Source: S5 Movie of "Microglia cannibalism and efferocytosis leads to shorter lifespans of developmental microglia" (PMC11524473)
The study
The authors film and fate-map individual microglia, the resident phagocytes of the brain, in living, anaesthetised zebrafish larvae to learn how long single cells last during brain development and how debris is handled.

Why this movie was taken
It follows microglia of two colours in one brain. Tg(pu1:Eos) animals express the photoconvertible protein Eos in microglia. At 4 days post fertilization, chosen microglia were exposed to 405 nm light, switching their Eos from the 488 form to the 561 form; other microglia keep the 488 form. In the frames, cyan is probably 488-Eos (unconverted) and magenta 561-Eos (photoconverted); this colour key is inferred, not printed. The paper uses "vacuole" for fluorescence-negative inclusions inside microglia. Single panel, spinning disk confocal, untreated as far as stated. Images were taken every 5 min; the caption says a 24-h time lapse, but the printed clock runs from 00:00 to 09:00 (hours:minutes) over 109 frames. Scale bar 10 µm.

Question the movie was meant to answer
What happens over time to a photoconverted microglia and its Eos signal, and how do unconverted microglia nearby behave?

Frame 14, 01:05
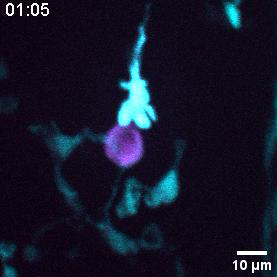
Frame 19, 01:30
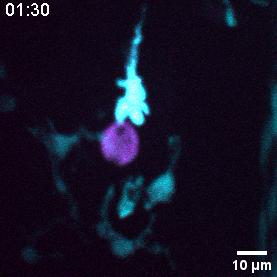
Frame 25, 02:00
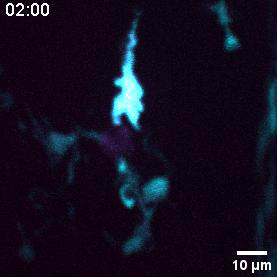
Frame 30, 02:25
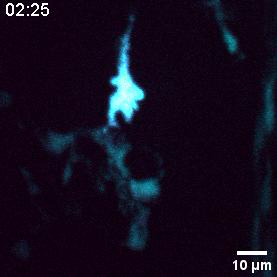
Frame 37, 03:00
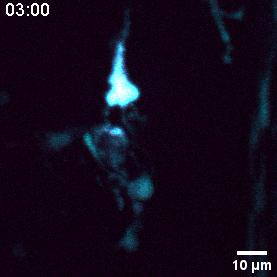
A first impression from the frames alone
A long-rounded microglia loses both Eos forms in about one 5-min step, with no prior swelling, shrinkage or fragmentation. Seen: the cell stays a smooth sphere of about 13 µm for nearly two hours. At 02:00 only a faint, angular 561-Eos remnant of similar extent is left, and it is gone by 02:05, while touching neighbours keep their signal. Established: sudden loss of a soluble protein without bright fragments fits membrane rupture better than apoptotic fragmentation. Inference: a lytic microglial death after a long, stable rounded stage. Exit from the focal plane is not excluded.

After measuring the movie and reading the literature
A rounded microglia empties in ten minutes
One rounded brain immune cell keeps its size and most of its red label for almost two hours, then loses about 86% of the label in one five-minute step and the rest in the next, an event the source paper already prints and describes as bursting.

What cannot be tested comes first. This movie has no membrane dye, caspase reporter, z-stack or sampling faster than 5 min, so membrane rupture in this cell is an inference and necroptosis is untested.

What is seen concerns one cell. The photoconverted microglia is already a sphere when filming begins. Through 01:55 it stays 12.4-13.8 µm wide with an axis ratio within 1.13, without blebs or fragments. Its integrated 561 signal is nearly flat from 00:25 to 01:45, then dips about 6% in the last ten minutes; its 488 signal declines slowly, partly with the background. Between 01:55 and 02:00 about 86% of the 561 signal above baseline goes, the 488 form with it, and by 02:05 none is left. For one frame a dim angular residue marks the old footprint. The first reader's observation is therefore confirmed, with the corrections that emptying takes one to two intervals and that the sphere is nearly, not perfectly, constant.

A focus fault is unlikely. Touching cells keep their level and sharpness, an artificial blur would have been detected, and the red is lost from a wide window, not spread sideways. The sphere never returns. A cell moving alone in depth is not formally excluded.

Other deaths are similarly fast. The bright upper cell here collapses over three frames. A cell in S2 loses most of its bright area in one frame. Three of five measured S6 sites empty within about two to four frames, and two were too dim to judge. One S6 site appears to be the S1 cell. A long spherical wait was not established in any of these three movies, and at least two cells lost label without being spheres.

Loss of soluble protein without fragments fits rupture, and the paper's inhibitor, caspase and PSVue data favour necroptosis for the population; the caspase inhibitor also lowered debris, which cuts the other way.

The source paper already reports this. Fig 3a prints this cell at 0 min and its remnant at 120 min. The text describes rounding, sudden disappearance and bursting. Fig 1j plots three cells staying round for roughly one to two hours. What is left is a number: how large the step was in one cell.

As a side result, red at the site later exceeds that of lower control cells but equals that of the bright upper cell at matched green, so uptake of the dead cell's label is neither shown nor excluded here. The finding is real, ordinary for this study, and published.

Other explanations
1. Exit from the imaged depth, about 6%. Against: touching cells hold level and sharpness, the sphere never returns, and the remnant is angular. For: no z data, unstated projection depth, and a confocal cell moving alone in z would also lose light.

2. Engulfment with quenching or digestion, about 4%. For: neighbours' processes occupy the space from frames 27-28 and a cup-like ring is seen at frames 34-46. Against: the space is empty at frame 26, and no 561-rich compartment follows. Red at the site does exceed the lower control cells (frame 36, G 90-120: 47 versus 25), which would favour transfer; but the bright upper cell has as much at matched green (frame 41: site 44/61/79/102, upper cell 46/60/79/100), so it needs no label from the dead cell.

3. Apoptosis, about 3% as the whole story. Against: no fragmentation. Secondary lysis of an apoptotic cell cannot be excluded with a cytosolic label.

4. Bleaching, display scaling or codec ghost, under 2%. Against: neighbours unchanged over the step; remnant shape differs from the disc.

5. Damage from 405 nm conversion as the cause of death: not testable here. Paper controls are at population level; S1, S2 and S6 deaths are in unconverted GFP animals.

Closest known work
Nearest, opened: PMC11524473 (source). Same: this very cell, its sudden loss, rounding then burst, no apoptotic bodies. Differs: no per-frame numbers; says 'shortly later' where this cell waits at least 1 h 55 min. Left as new: only the size of the step and the near-constant label before it.

PMC11527359 (primer, opened): microglia 'shrink up and burst'; no new measurement.

Not opened, opening lines only: PMC12779560: SIGLEC12 acts at the rupture step downstream of MLKL, and deficient cells stay ballooned; not microglia in vivo. PMC10657445: NINJ1 in membrane permeabilization, activated by swelling, which is not seen here. PMC12830592: zebrafish neutrophil and macrophage death pathways; related organism and theme.

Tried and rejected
Whole-field focus or frame fault: rejected from neighbours' level and sharpness, with a blur control that is detected. Two of the five sharpness windows were discarded: 'edge' includes the static scale bar, and in 'UR' a process enters at frame 24.

Sideways spread or lateral shift of the sphere: rejected by the wide-window sum.

561 transfer to neighbours: not demonstrated, because red at the site matches the bright upper cell; partial saturation and rendered colours mean uptake is not disproved.

Stable sphere as a general prelude: not supported. The S1/S6-C cell and the bright upper cell here lose label while not spherical. S2 roundness is unusable because the mask merges with a neighbour.

'One step' as a universal speed: not supported. Losses take one to about four frames, and S1/S6 fields vary in brightness between frames, although other S1 cells held p99 234-253 over frames 48-57, across the loss. S6 B and F too dim; D not measured.

